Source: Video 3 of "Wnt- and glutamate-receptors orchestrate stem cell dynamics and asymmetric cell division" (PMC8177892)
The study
The authors culture single mouse embryonic stem cells (ESCs), with or without beads carrying the signal Wnt3a, and compare wild-type cells with cells lacking Wnt-pathway components or glutamate receptors. They examine thin signalling protrusions (cytonemes), handling of the beads, and cell division.

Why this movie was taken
It is one of a set showing the protrusions of each genotype. These are Lrp6 knockout ESCs (Lrp6 is a Wnt co-receptor), from two independent clones, #1 and #2. CellMask Deep Red stains the plasma membrane; greyscale is inverted, so darker means more stain. Cells were imaged about 4 h after seeding on a spinning disk confocal (40x), every 10 s for 10 min. No beads are mentioned for this imaging. The caption describes yellow boxes as contrast-enhanced magnifications. The file appears to join whole-cell and magnified clips; which clone each shows is unsure from the two frames seen. The first frame's clock reads 00:00 (min:s); the last shows no clock. Scale bar 10 µm.

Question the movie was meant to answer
What do the protrusions of cells without Lrp6 look like, and how, if at all, do they change over time?

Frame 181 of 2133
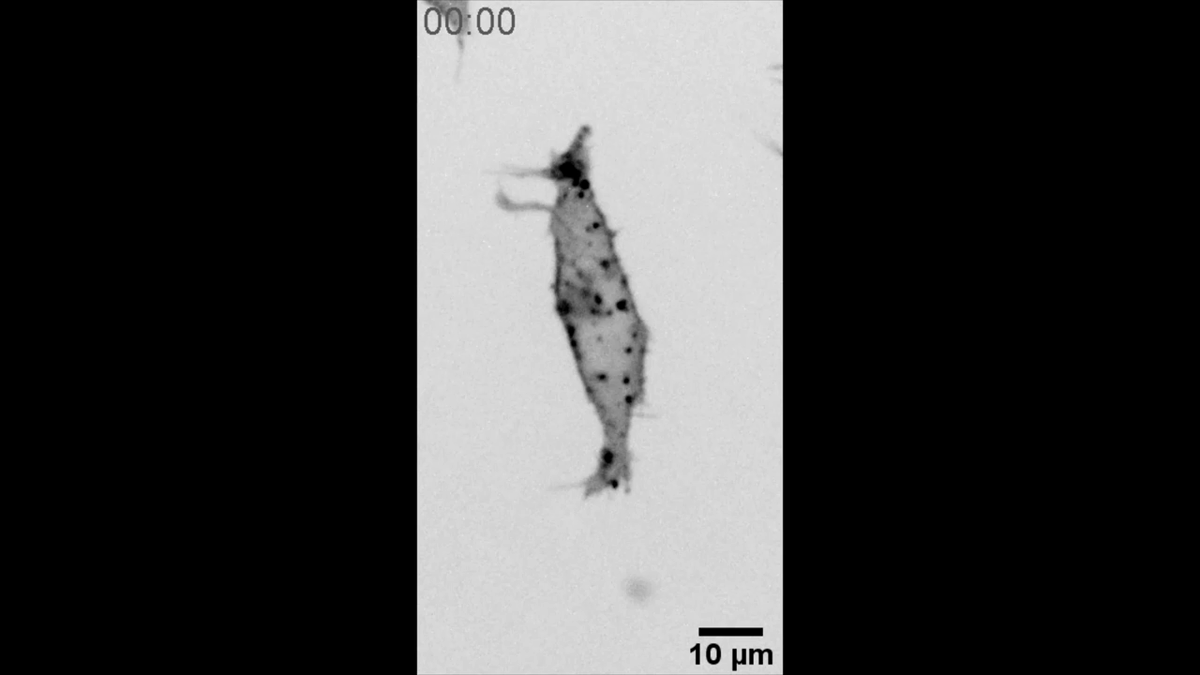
This clone #1 Lrp6-knockout embryonic stem cell has spread and elongated to roughly 55–60 µm, and already carries thin membrane protrusions with no Wnt bead mentioned as a target. In ESCs, actin-based cytonemes let a single cell explore its surroundings and contact a localized Wnt source (PMC7132109). Lrp6 normally acts with Frizzled to receive Wnt3a at the membrane; its activated tail recruits Axin, so β-catenin escapes destruction. The related Lrp5 may still supply some of that function here. The movie probes whether cells without Lrp6 can still build, extend and retract these protrusions.

At time zero, both tapered ends are the main sites of outgrowth. One end bears a short, thick process and a fine, straight protrusion about 10 µm long, with a thicker, curved one ending in a hook just behind it. The other end is splayed, probably adhering to the substrate, and sends out a fainter filament; another short one leaves the flank nearby. Loss of Lrp6 therefore does not abolish protrusions in this cell. CellMask also marks many internal puncta, probably endocytosed membrane, with a cluster beside a paler region that may be the nucleus. Whether the protrusions are growing, retracting or stable cannot be judged yet.

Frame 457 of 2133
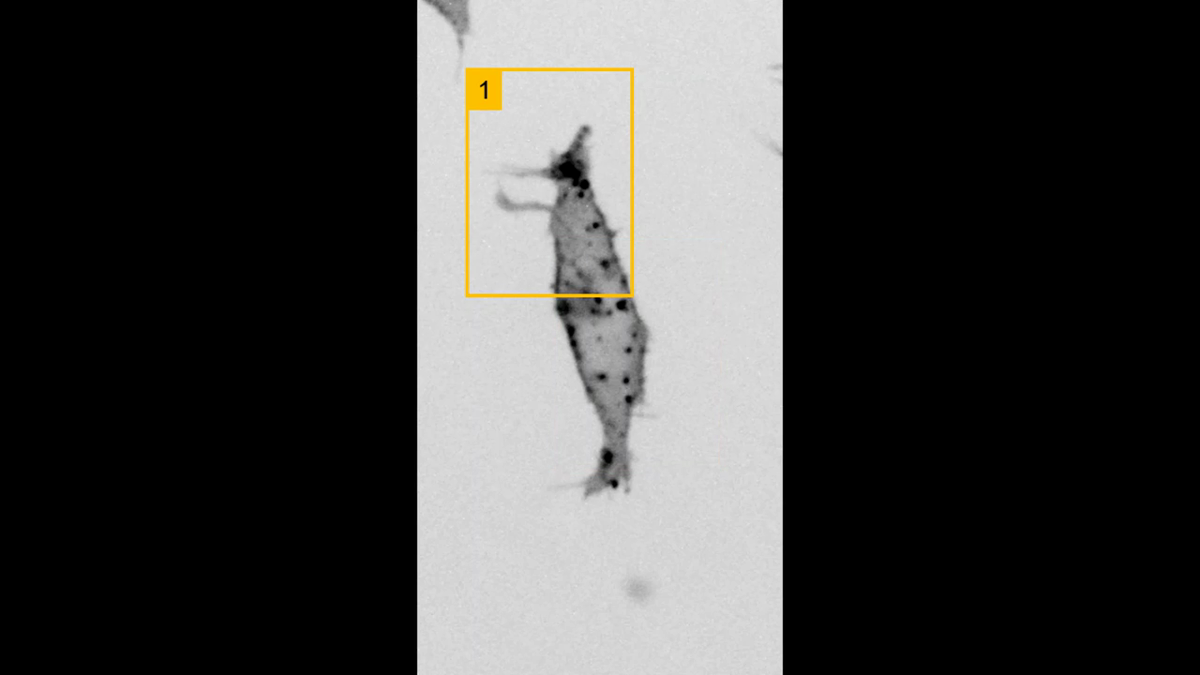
The Lrp6-knockout cell remodels its protrusions within minutes, so they are dynamic without this co-receptor. By 02:20 the straight protrusion has shortened to roughly half its length and the hooked one has also shortened; the straight one is gone by about 03:20, and the hooked one shrinks to a thin filament that lasts until about 05:00. As they withdraw, the opposite flank bursts out: a broad, faint sheet spreads there by 02:40, then narrows by 03:20–04:00 into several branched, diverging filaments about 5–7 µm long. By 05:00 mainly one remains, and the flank is almost bare by 06:40. The small protrusion there at 07:40 is new. Meanwhile the splayed end narrows to a point.

Actin probably drives this: a branched network can spread a sheet and bundles support filaments, while rearward flow and disassembly withdraw them. With no known Wnt source to capture, short-lived probing is plausible. The cell interior also pales as its edge sharpens, so bleaching, a focus shift or lifting from the substrate could exaggerate the losses. Stained puncta gather along one side, probably through endosome transport.

The long protrusions have not regrown now: this is the time-zero image again, with the protrusion-bearing end marked for magnification.

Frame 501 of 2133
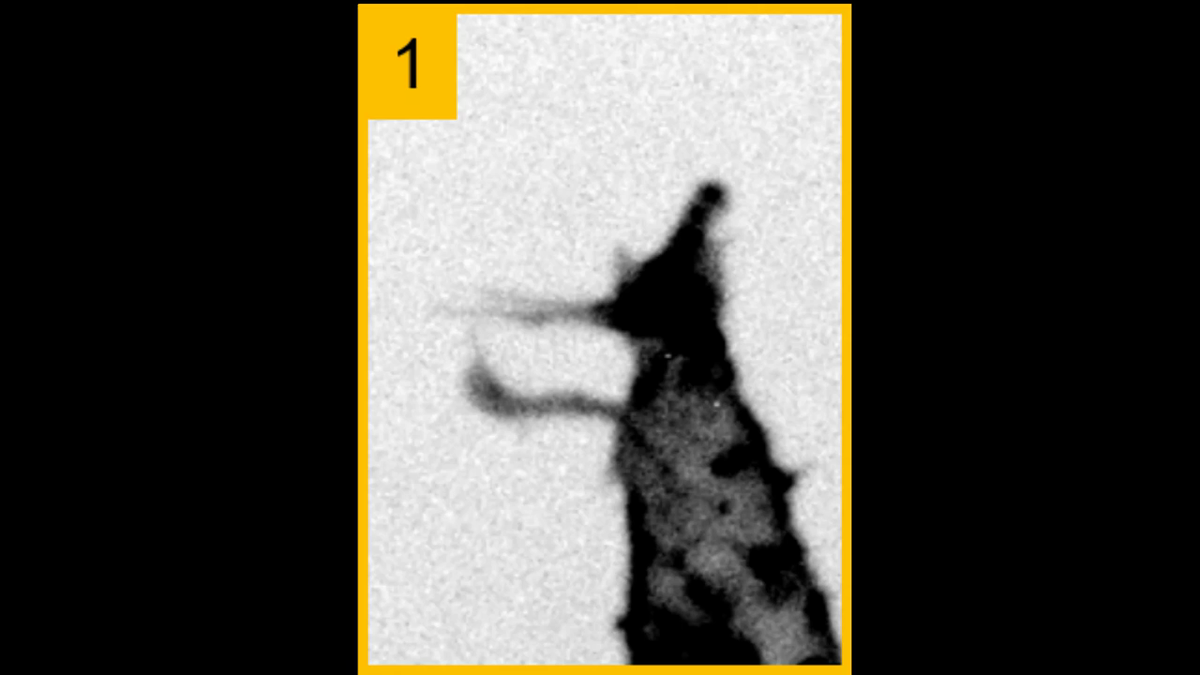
The Lrp6-knockout cell has not changed: this magnified view matches its time-zero shape, so no time has passed biologically, but the architecture of its two long protrusions is now clearer. The straight one leaves a broad, heavily stained base and splits distally into at least two faint strands, so my earlier description of a single fine protrusion was too simple. Its base could hold a shared actin bundle that frays outward, or neighbouring filopodia may run side by side.

The hooked protrusion keeps a more even width, swells at its bend and continues as a very thin filament toward the straight one, without clear contact. Its curve suggests a flexible process not anchored along its length, perhaps lifted off the substrate. Short spikes also stud the opposite flank, so membrane outgrowth without Lrp6 is not limited to the long protrusions. The solid dark tip reflects enhanced contrast, not extra membrane.

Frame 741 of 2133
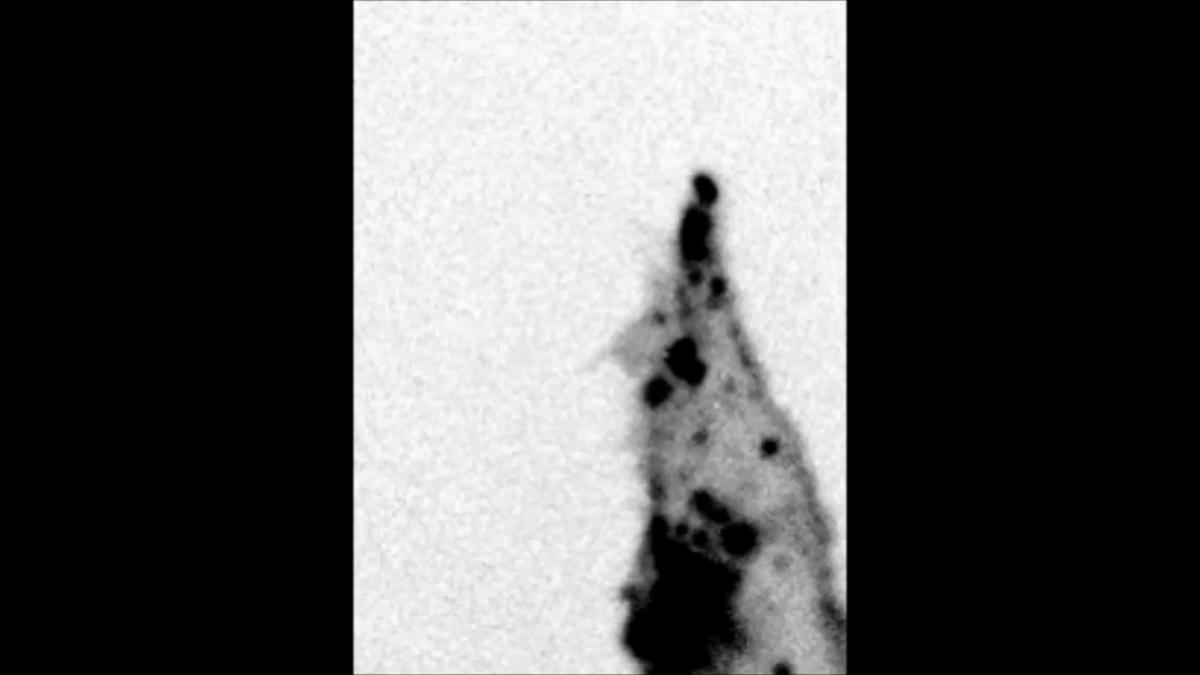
The Lrp6-knockout cell withdraws its two long protrusions one after the other, so they are probably controlled locally. The straight one goes first, thinning to a filament while membrane gathers in a bulge that moves toward its base; two or three fine filaments flash out beside it within the first minute and are soon lost. The hooked one holds its length longer, then crumples into a short stub with a ragged, fan-like tip, and finally leaves only a thin filament that fades around the midpoint of the ten minutes. The bulge and crumpling suggest that the actin core was lost or pulled back faster than the membrane could be reabsorbed.

The cell later pushes out a small, faint sheet with a filament at its point, between the two former bases. It can therefore restart outgrowth at an end that had withdrawn.

The dark tip resolves into separate bodies as surrounding stain fades, so contrast was also hiding clustered, probably endosomal, membrane there. Similar bodies shift position through the cytoplasm. Continued uptake could move dye inward, but bleaching or focus drift could also explain the paler edge.

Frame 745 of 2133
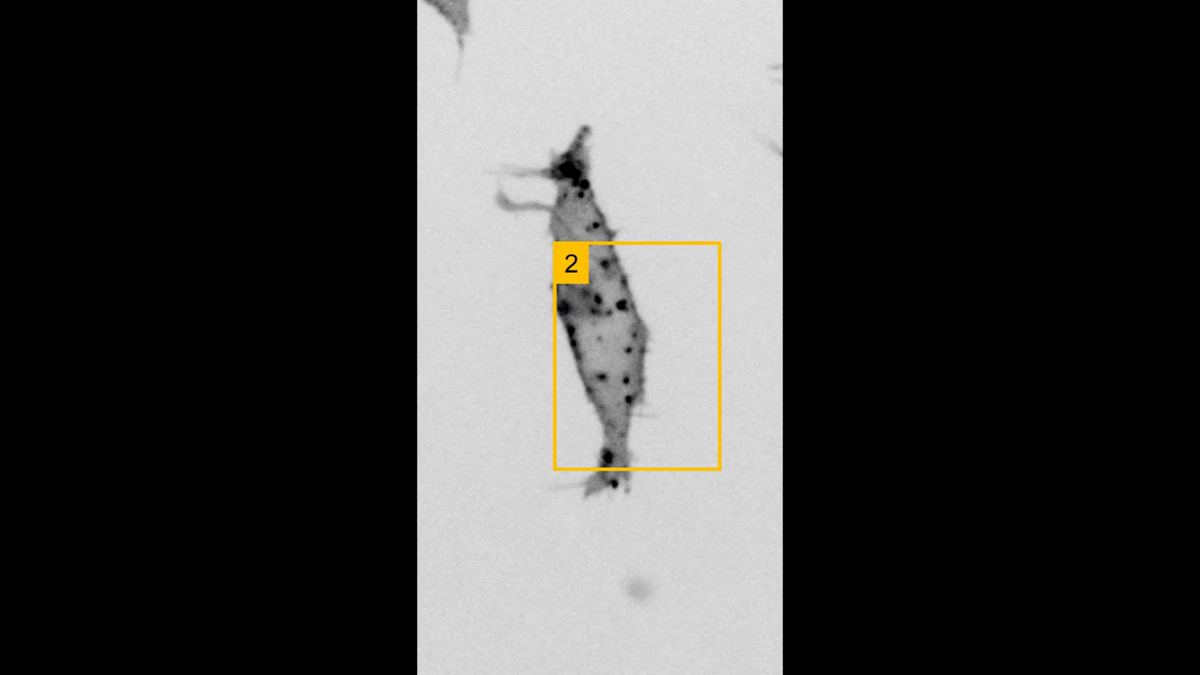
The Lrp6-knockout cell has not moved on: this is its time-zero state again, with both long protrusions still extended, so their reappearance is not regrowth. The region now marked for magnification is the mid-body and one flank, where the branched protrusion appeared later in the whole-cell sequence.

At the start, this flank carries only short membrane spikes and a faint, fine filament, possibly two side by side, where the body begins to taper. The later branched protrusion could have grown from this filament or started anew nearby; the magnified sequence may distinguish these. Several stained puncta, probably endosomes, lie just inside the same edge, but their closeness does not show that they supply membrane for outgrowth.

A neighbouring cell, presumably also Lrp6-knockout, tapers into a thin filament too, so protrusion formation without Lrp6 is probably not peculiar to one cell.

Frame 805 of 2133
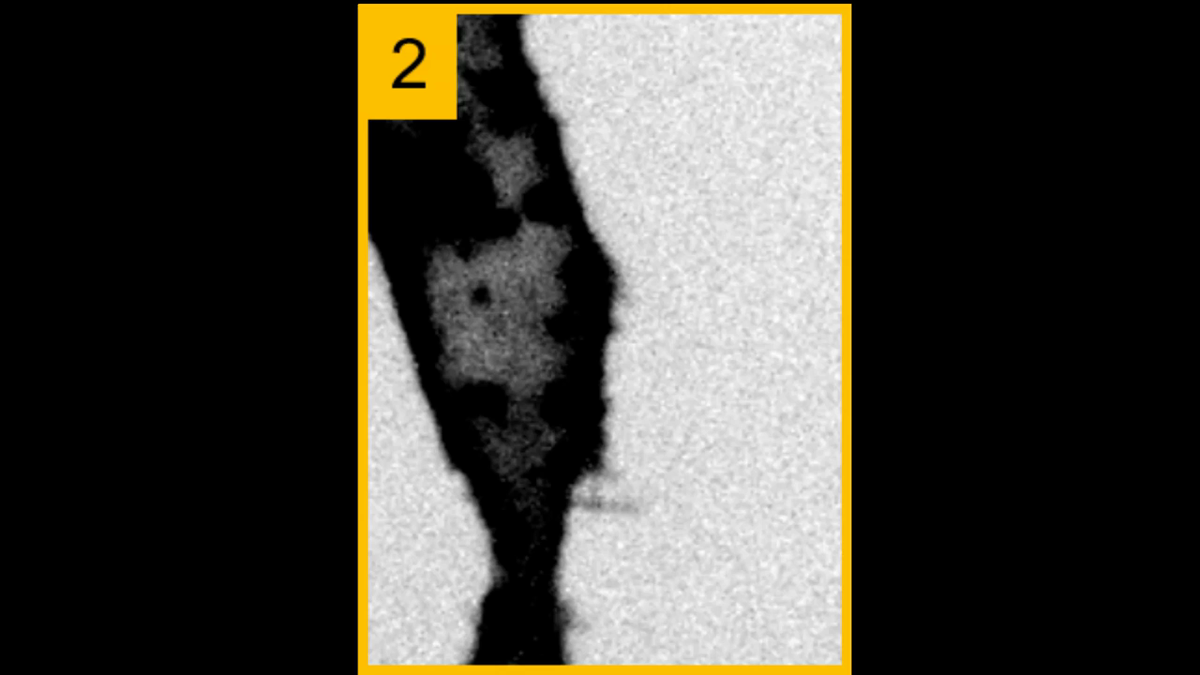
The Lrp6-knockout cell has not changed: this magnified view matches its time-zero shape, so it serves as the baseline for outgrowth from the flank. The fine filament emerges where the body narrows beyond the paler region. It is about 3–4 µm long, straight, and more strongly stained near its base. My earlier "possibly two" is better read as one main filament beside a very short stub at the shoulder of the cell. The filament is probably a small actin-supported filopodium, although actin is not labelled. Elsewhere the same flank shows only low, blurred bumps.

The paler region fills most of the widest part of the body, with stained cytoplasm pressed around it, which supports its being the nucleus. The single punctum over it is probably an endosome above or below the nucleus. The scalloped inner border partly reflects puncta merging with the rim under enhanced contrast, so it does not show the true nuclear outline.

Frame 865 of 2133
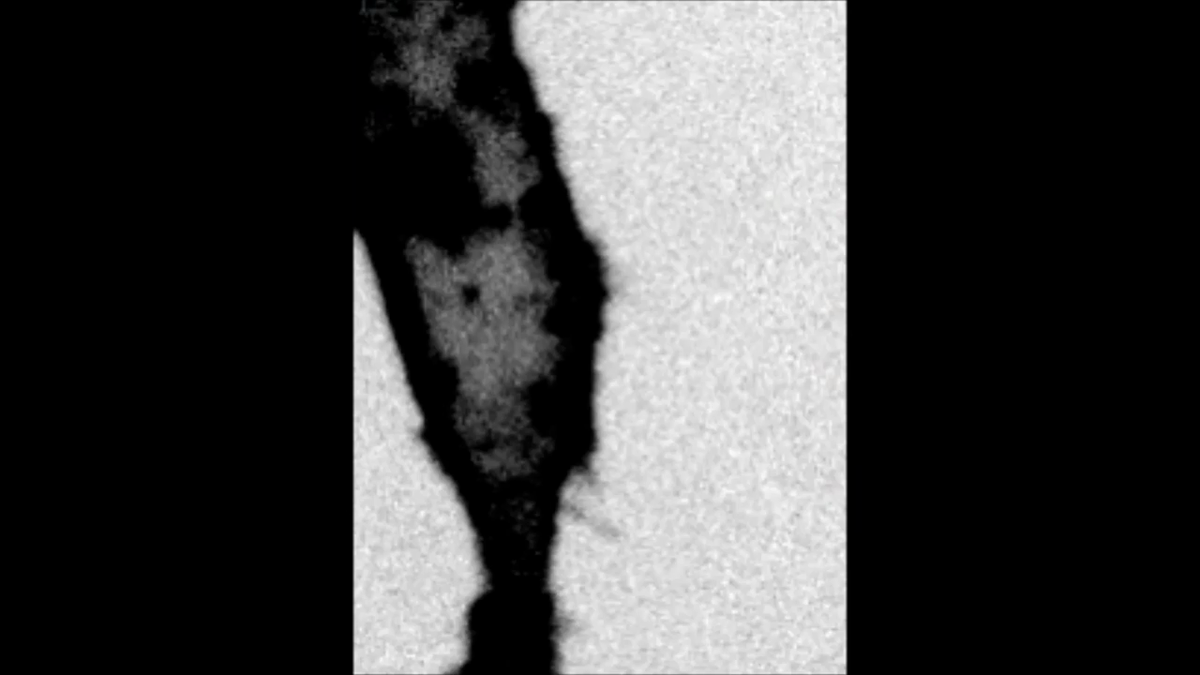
The Lrp6-knockout cell keeps its flank filament but swings it by roughly 25–30° toward the narrow end of the body, with little change in length. The base stays where the cell narrows, so the filament appears to pivot rather than slide along the membrane. In other cells, filopodia sweep when actomyosin turns or pulls their roots; a free, flexible filament could also be moved by the medium. Replacement by a new filament from the same site is possible too. Its slight fading may mean it has tilted out of focus. The stub at the shoulder looks a little more drawn out, but no branching has begun.

Inside, stained bodies that indented the paler region toward the narrow end have thinned or moved aside, probably endosomes in transit, while the single punctum stays almost in place. This supports the view that puncta, not the nuclear envelope, shape that scalloped border.

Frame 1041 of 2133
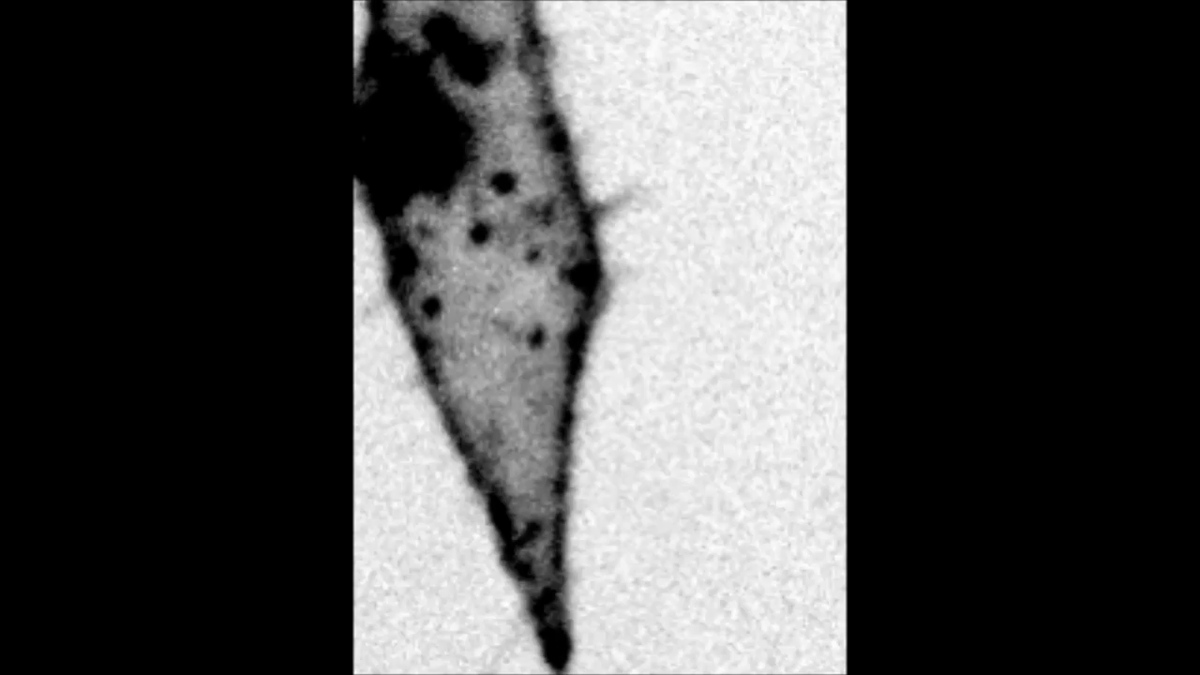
The Lrp6-knockout cell fires repeated bursts of outgrowth from its flank, then withdraws most of them. A short, stout process rises in the first minute above the widest point and thins away, while the pivoting filament disappears. A broad, faint sheet then spreads from the widest flank at about 02:40–03:00 and draws back within a minute, leaving several diverging filaments, the longest about 7 µm. One perpendicular filament with a broad base follows by about 05:00; the flank then falls almost bare, until new short filaments appear there in the last few minutes. This corrects my idea that the branched protrusion might grow from the taper filament: the filaments emerge from a withdrawing sheet. In other cells, actin bundles embedded in a lamellipodium can be left standing in this way, and similar local actin assembly probably drives each round here, so the machinery for repeated probing works without Lrp6.

Meanwhile the narrow end loses its wide outer part and draws to a point, leaving thin strands that resemble retraction fibres, perhaps as adhesions release.

Puncta now wander across a pale interior reaching toward the tip, so calling that whole region the nucleus is doubtful. Focus drift or bleaching may contribute to the paling.

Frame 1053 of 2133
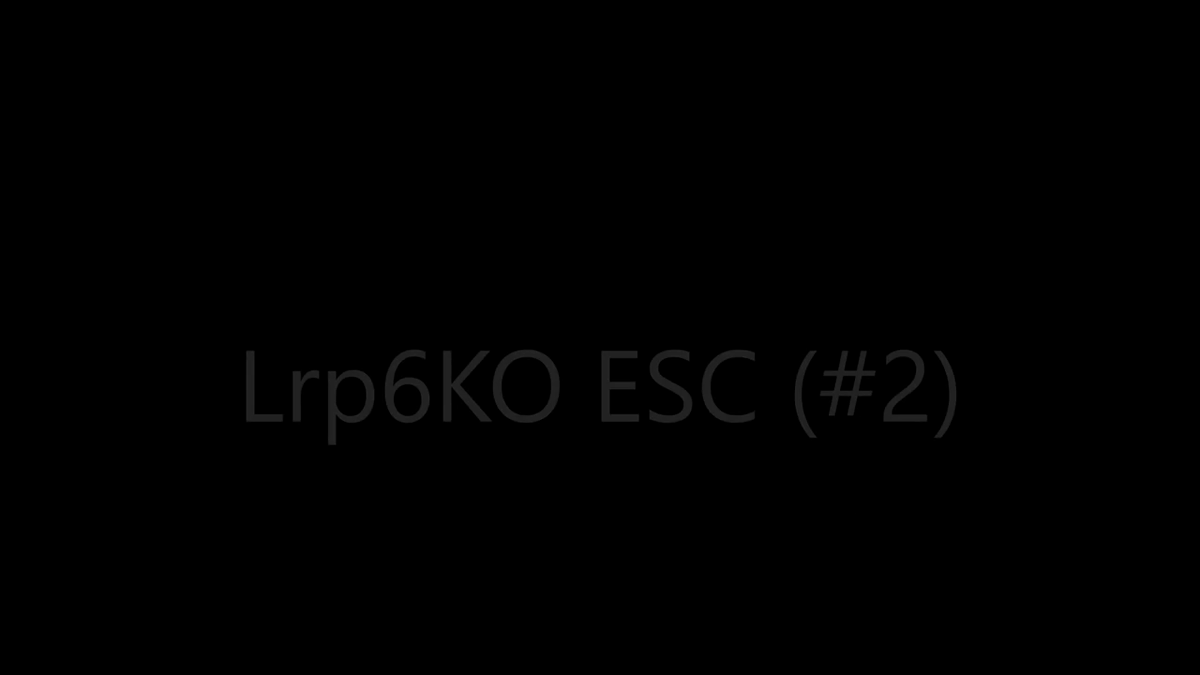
No cell is visible here, so the Lrp6-knockout system shows no new behaviour: a title introduces the second independent clone, #2. The cell followed so far was introduced by its own title as clone #1, so everything seen until now belongs to that line.

The change of clone matters because ESC lines grown from single cells can differ in adhesion, spreading or actin activity for reasons unrelated to the deleted gene, including off-target edits. If clone #2 also extends, withdraws and restarts thin protrusions within minutes, that behaviour is more likely to be compatible with Lrp6 loss in general than a quirk of one line. It would still not show that the protrusions are normal, which needs wild-type cells measured the same way. So far the evidence for dynamic protrusions without Lrp6 comes essentially from one cell over about ten minutes.

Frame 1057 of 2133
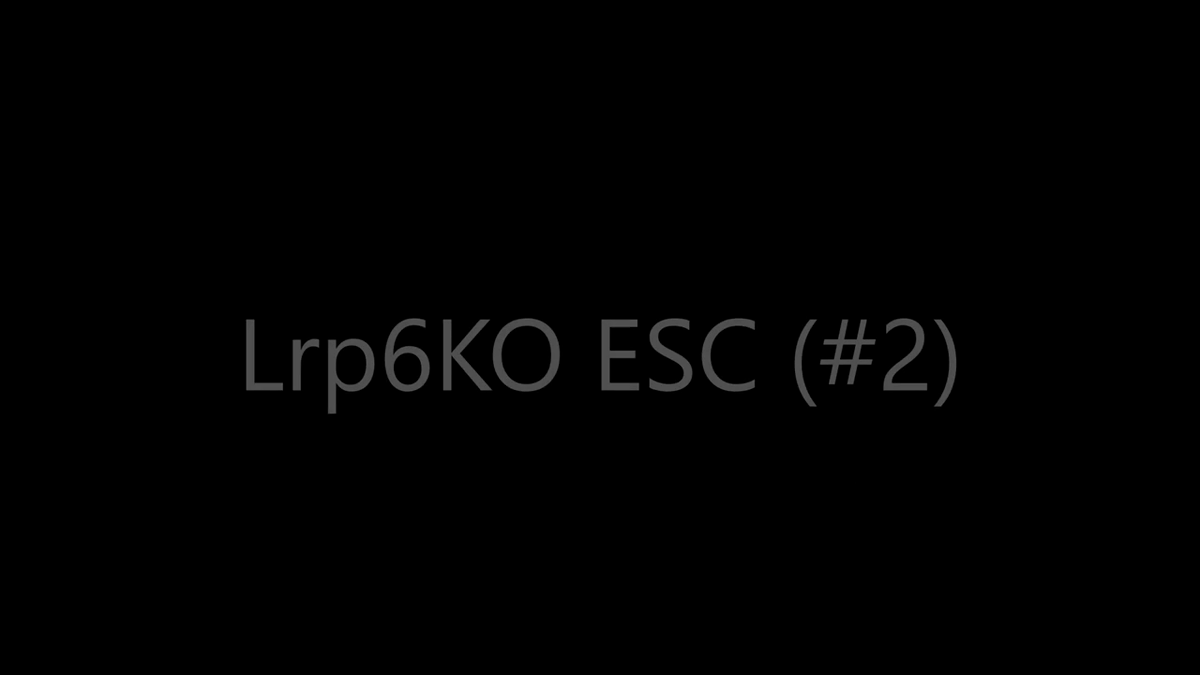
The Lrp6-knockout cells are still out of view: only the title for clone #2 is on screen, so this interval adds no evidence about how protrusions behave without Lrp6, and no biological time can be read from it. The comparison between clones remains open until a clone #2 cell appears.

